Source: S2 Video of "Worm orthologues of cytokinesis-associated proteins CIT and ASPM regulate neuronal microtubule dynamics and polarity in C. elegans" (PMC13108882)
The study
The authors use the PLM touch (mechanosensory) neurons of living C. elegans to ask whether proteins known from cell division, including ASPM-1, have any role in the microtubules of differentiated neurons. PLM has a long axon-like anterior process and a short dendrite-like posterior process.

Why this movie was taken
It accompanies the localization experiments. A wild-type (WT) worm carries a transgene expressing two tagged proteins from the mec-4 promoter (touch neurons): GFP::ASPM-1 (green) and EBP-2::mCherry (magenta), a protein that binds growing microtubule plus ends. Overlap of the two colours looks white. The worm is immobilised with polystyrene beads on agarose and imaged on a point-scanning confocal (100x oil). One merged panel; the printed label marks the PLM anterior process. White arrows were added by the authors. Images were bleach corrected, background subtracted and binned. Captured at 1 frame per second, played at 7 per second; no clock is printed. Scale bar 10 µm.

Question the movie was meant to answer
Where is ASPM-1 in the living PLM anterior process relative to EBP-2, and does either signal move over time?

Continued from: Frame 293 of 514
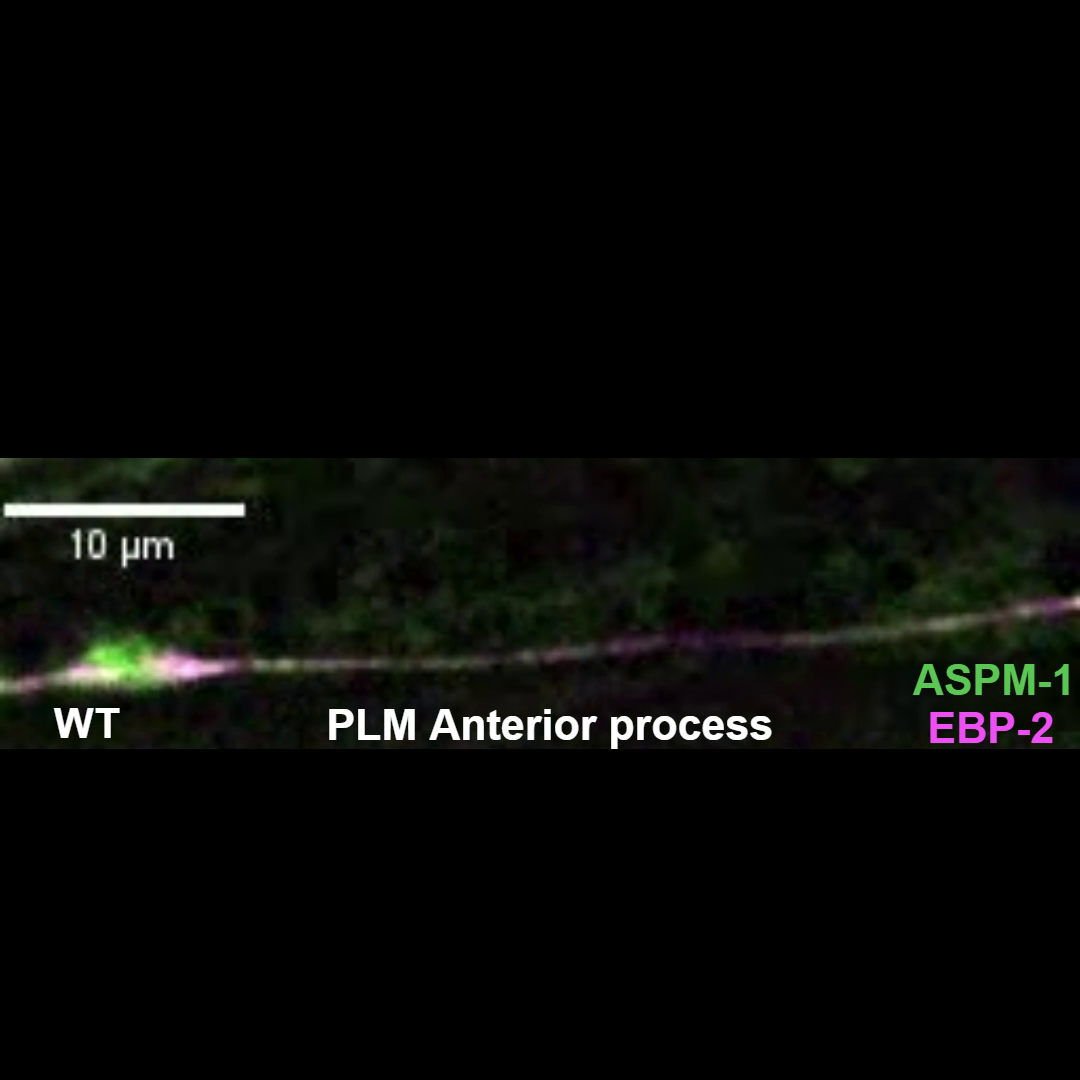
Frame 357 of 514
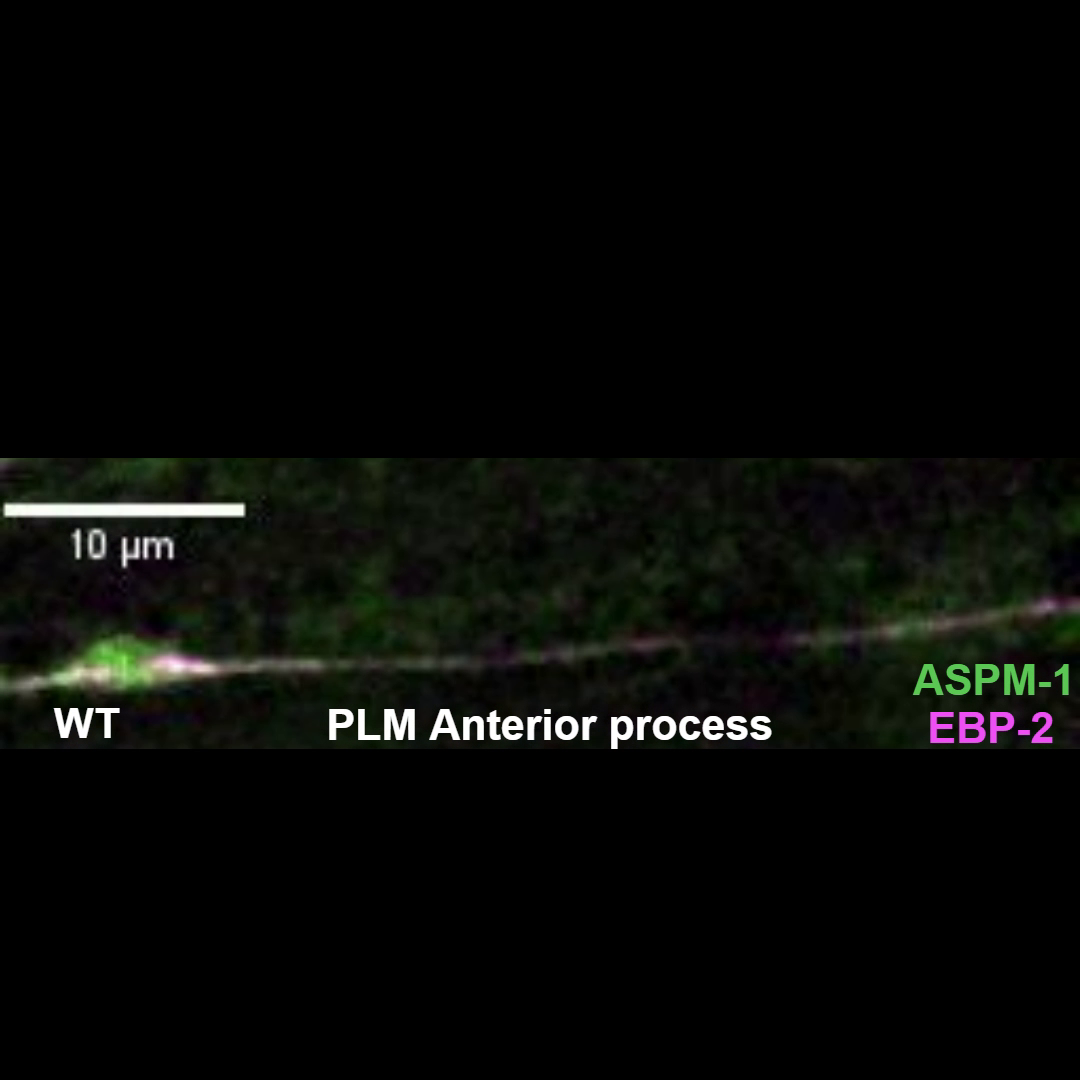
The neuron maintains the same separation of ASPM-1 and EBP-2 for about another 15 s, with only fluctuation inside those territories. ASPM-1 fills the rounded, EBP-2-poor compartment throughout. Its extension across the cell body is interrupted by overlap for a couple of seconds late in the interval, then returns, so it is a recurring feature rather than a spreading one.

At the base of the anterior process, EBP-2 excess is most distinct a little past halfway, then gives way largely to overlap without moving outward. The balance jumps up and down from one second to the next, with no memory of the previous image, which suits noise or small focus changes better than microtubules growing for many seconds.

Farther out, EBP-2 excess briefly extends beyond the middle region, then fades. About 22 µm along the process, both proteins stay weak, at about half the level of the stretches on either side. The recurring EBP-2 excess there therefore partly reflects scarce ASPM-1, or a stretch slightly out of focus, rather than a site of repeated growth. ASPM-1 remains patchy elsewhere along the process, and neither protein makes a traceable run.

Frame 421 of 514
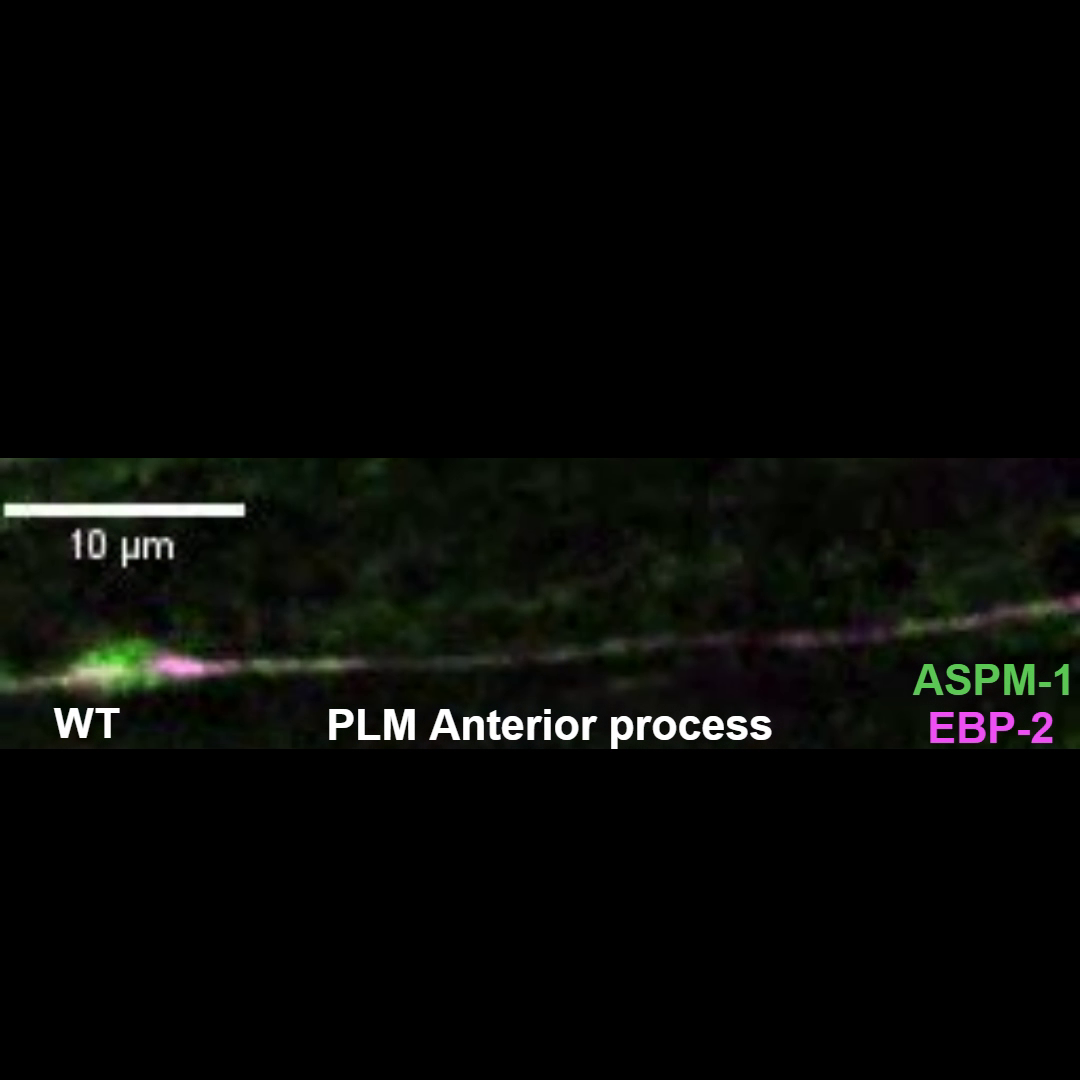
Over about 15 s, EBP-2 excess at the base of the anterior process keeps coming and going. It is clear in some images and close to overlap a second later, and it happens to be strong as the interval ends. It does not tip steadily toward EBP-2, and the patch does not travel outward. An EBP-2-enriched base that is sampled noisily would look like this, whether the protein sits on plus ends near the entrance to the process or in a soluble pool; the merge shows only a ratio.

In the cell body, ASPM-1 keeps its rounded compartment. Its extension across the cell body gives way to overlap midway and only partly returns, consistent with cytoplasm beneath a nucleus sampled at slightly varying focus.

About 22 µm along the process, EBP-2 excess becomes more evident, but the stretch remains the dimmest part of the process and ASPM-1 does not recover there. The excess therefore still says little about local plus-end growth. ASPM-1 remains patchy on either side, and neither protein makes a traceable run.

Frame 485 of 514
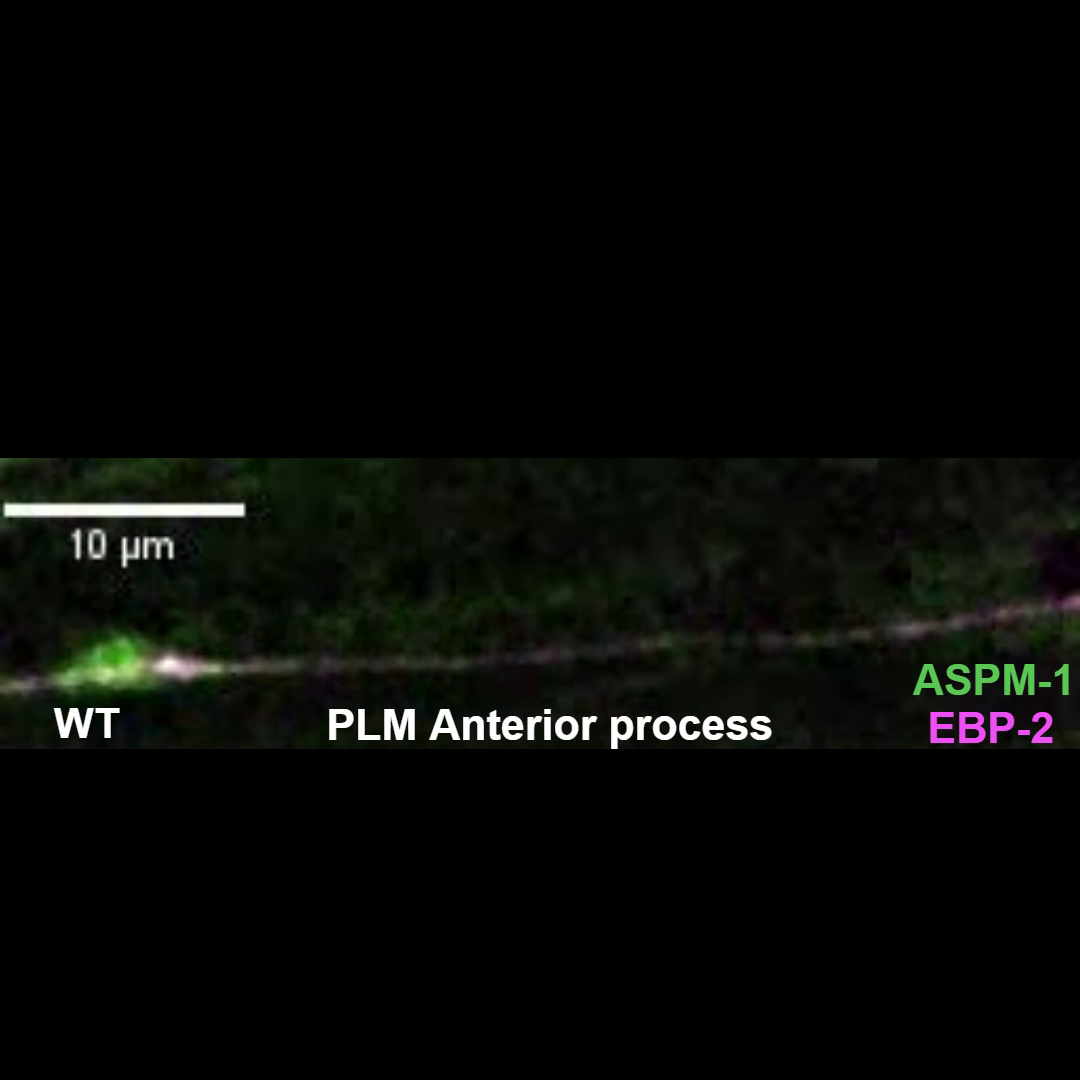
Over about 15 s, the neuron keeps both proteins at the base of the anterior process, with EBP-2 excess fluctuating there around a fairly constant level. The excess first reaches about a micrometre into the process, retreats, returns strongly late in the interval, then gives way to overlap in the last image. The overlap shows that ASPM-1 shares this site. Plus ends growing and stopping there could swing the ratio, as could a soluble pool, but the balance mostly changes at random from one second to the next, so noise or small focus changes are the simpler reading. The outward reach is not followed by a patch moving down the process.

In the cell body, ASPM-1 still fills the rounded, probably nuclear compartment. The cytoplasm beneath leans slightly further toward ASPM-1 than at the start, though by no more than earlier fluctuations.

Farther out, the dim middle of the process stays weak and loses most of its EBP-2 excess as EBP-2 fades. ASPM-1 persists in patches on either side, including those about 10, 14 and 18 µm along the process, but its particles still cannot be followed individually.

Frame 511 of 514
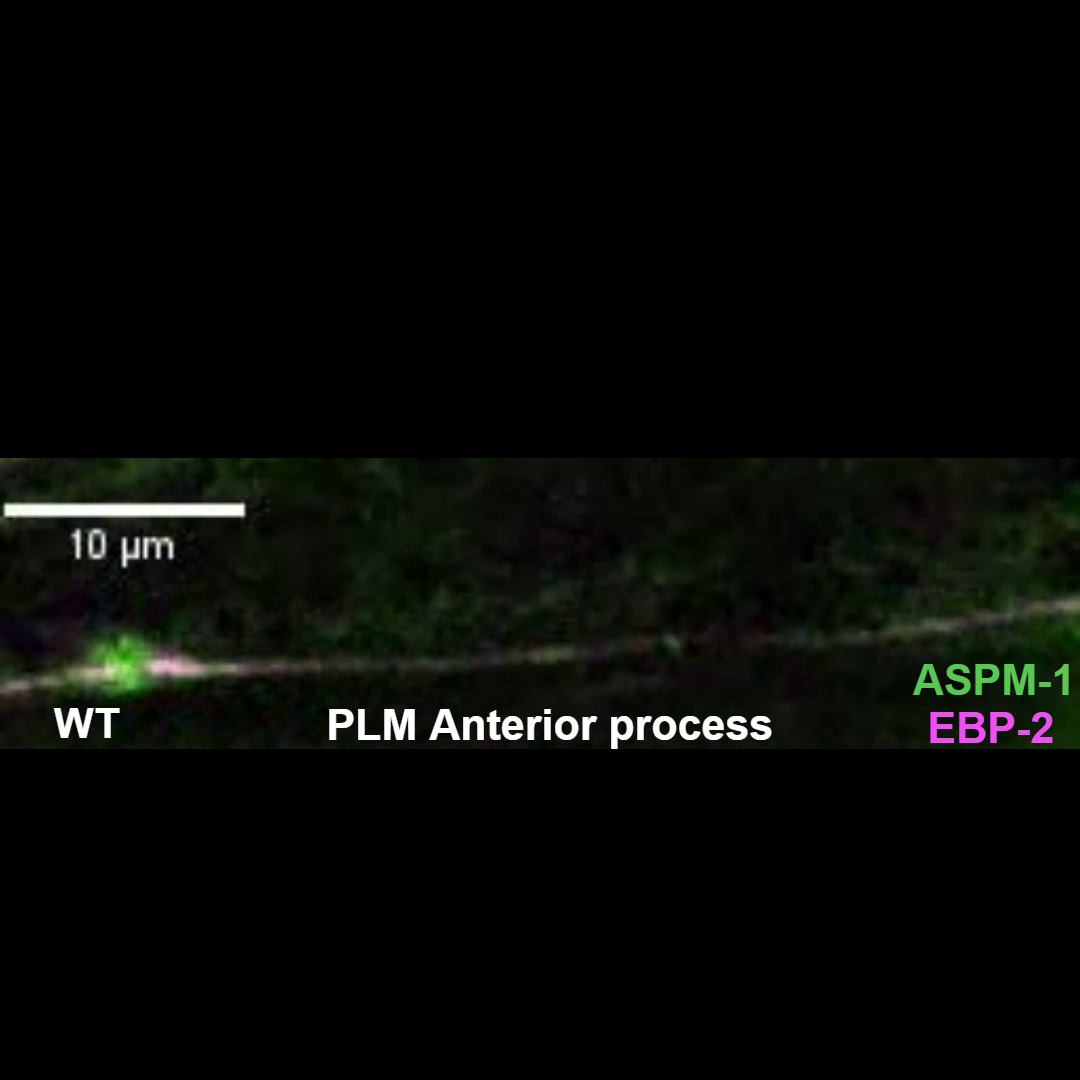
Over the last 6 s, the neuron keeps ASPM-1 and EBP-2 in the same territories. In the cell body, overlap with some EBP-2 excess briefly links the cytoplasm beneath the rounded compartment to the base of the anterior process. ASPM-1 excess then extends right across the cell body and separates them again. This reversal within seconds suits slight focus changes around a nucleus or noise better than ASPM-1 moving between compartments.

At the base of the process, weaker EBP-2 excess returns and fluctuates in place, while the first micrometres of the process now lean slightly toward ASPM-1. About 19 µm along the process, a small spot with slight ASPM-1 excess appears beside the dim middle stretch only in the last image, so it could be a particle or noise.

Overall, ASPM-1 persists in this postmitotic process. Its patches largely keep their positions for the two minutes of imaging and overlap EBP-2, whose own pattern is kept less well. Neither protein is seen travelling outward image by image, so the movie shows no ASPM-1 moving with growing plus ends. Faint or rare comets could still be lost in the noise, and the merge cannot establish minus-end binding.

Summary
The PLM neuron supplies ASPM-1 and EBP-2 from its cell body to the microtubule-filled anterior process. Other work shows that most EBP-2 comets in this process run away from the cell body (PMC10470942) and that ASPM proteins bind spindle minus ends (PMC10047693). The file repeats each image four or five times, so its 514 frames hold 120 images, or about 2 min of real time. At 0 s, overlap saturates much of the cell body, and the process carries both proteins in patches. Over the first 10 s both patterns hold about equally well. Over about 30 s EBP-2's pattern changes more, while ASPM-1 patches about 10, 14, 18 and 30 µm along the process remain to the end. By about 23 s (frame 101), ASPM-1 marks a rounded, EBP-2-poor compartment, probably the nucleus. From about 53 s (frame 229), EBP-2 excess is distinct at the base of the anterior process, then fluctuates from second to second without moving outward. Both signals in the process fall by roughly 60–70% despite bleach correction, EBP-2 more than ASPM-1, so the drift from EBP-2 excess to overlap along the process is probably mostly fading. The neuron thus keeps its broad protein territories while local ratios fluctuate.

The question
Largely answered for position, partly for movement. ASPM-1 is present along the PLM anterior process, in uneven patches that overlap EBP-2 or alternate with it (frames 1, 101, 229, 421 and 511). It is mostly stationary: its pattern in the last 20 s still resembles that in the first 20 s, far better than chance, whereas EBP-2's barely does. The two proteins share several bright sites, so a locally thicker or better-focused process could explain part of the persistence. Neither protein shows more outward than inward or random runs between images a second apart. Frequent bright comets would have stood out; faint or rare ones would not. At the first arrow (frames 1–17), a faint spot steps outward by less than a micrometre, too briefly to call a comet. The second arrowed spot, about 11.5 µm out, recurs in place. The movie therefore shows location and little movement, but not whether ASPM-1 binds minus ends or microtubules at all. The separate, unsaturated channels would settle the motion better.

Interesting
1. ASPM-1 fills a rounded, EBP-2-poor compartment in the cell body (clear in frames 101 and 229). It may be nuclear in this postmitotic neuron, or the transgene may overload it. I am fairly confident of the compartment, moderately of its identity. Its early sharpening is probably the cell body fading out of saturation. A nuclear marker and endogenously tagged ASPM-1 would test both.

2. EBP-2 excess recurs at the base of the anterior process (frames 229, 421), sharing the site with ASPM-1. Both proteins dim there, ASPM-1 the more, so the excess is partly unmasked as overexposure ends. Microtubules might grow often at this entrance, or the wider base might hold more soluble EBP-2. The enrichment is fairly clear, its cause uncertain. Single-channel imaging with a soluble volume marker, then a comparison with aspm-1 mutants, would help.

3. ASPM-1 patches hold their places for about 2 min. They could mark stable microtubules or their minus ends, or simply thicker or better-focused parts of the process. I am fairly confident of the persistence, and not of its cause. The minus-end protein PTRN-1 also forms immobile puncta in C. elegans neurites (PMC3932522), so co-imaging the two, with a volume marker and with and without microtubule depolymerisation, would test binding; FRAP would measure turnover.

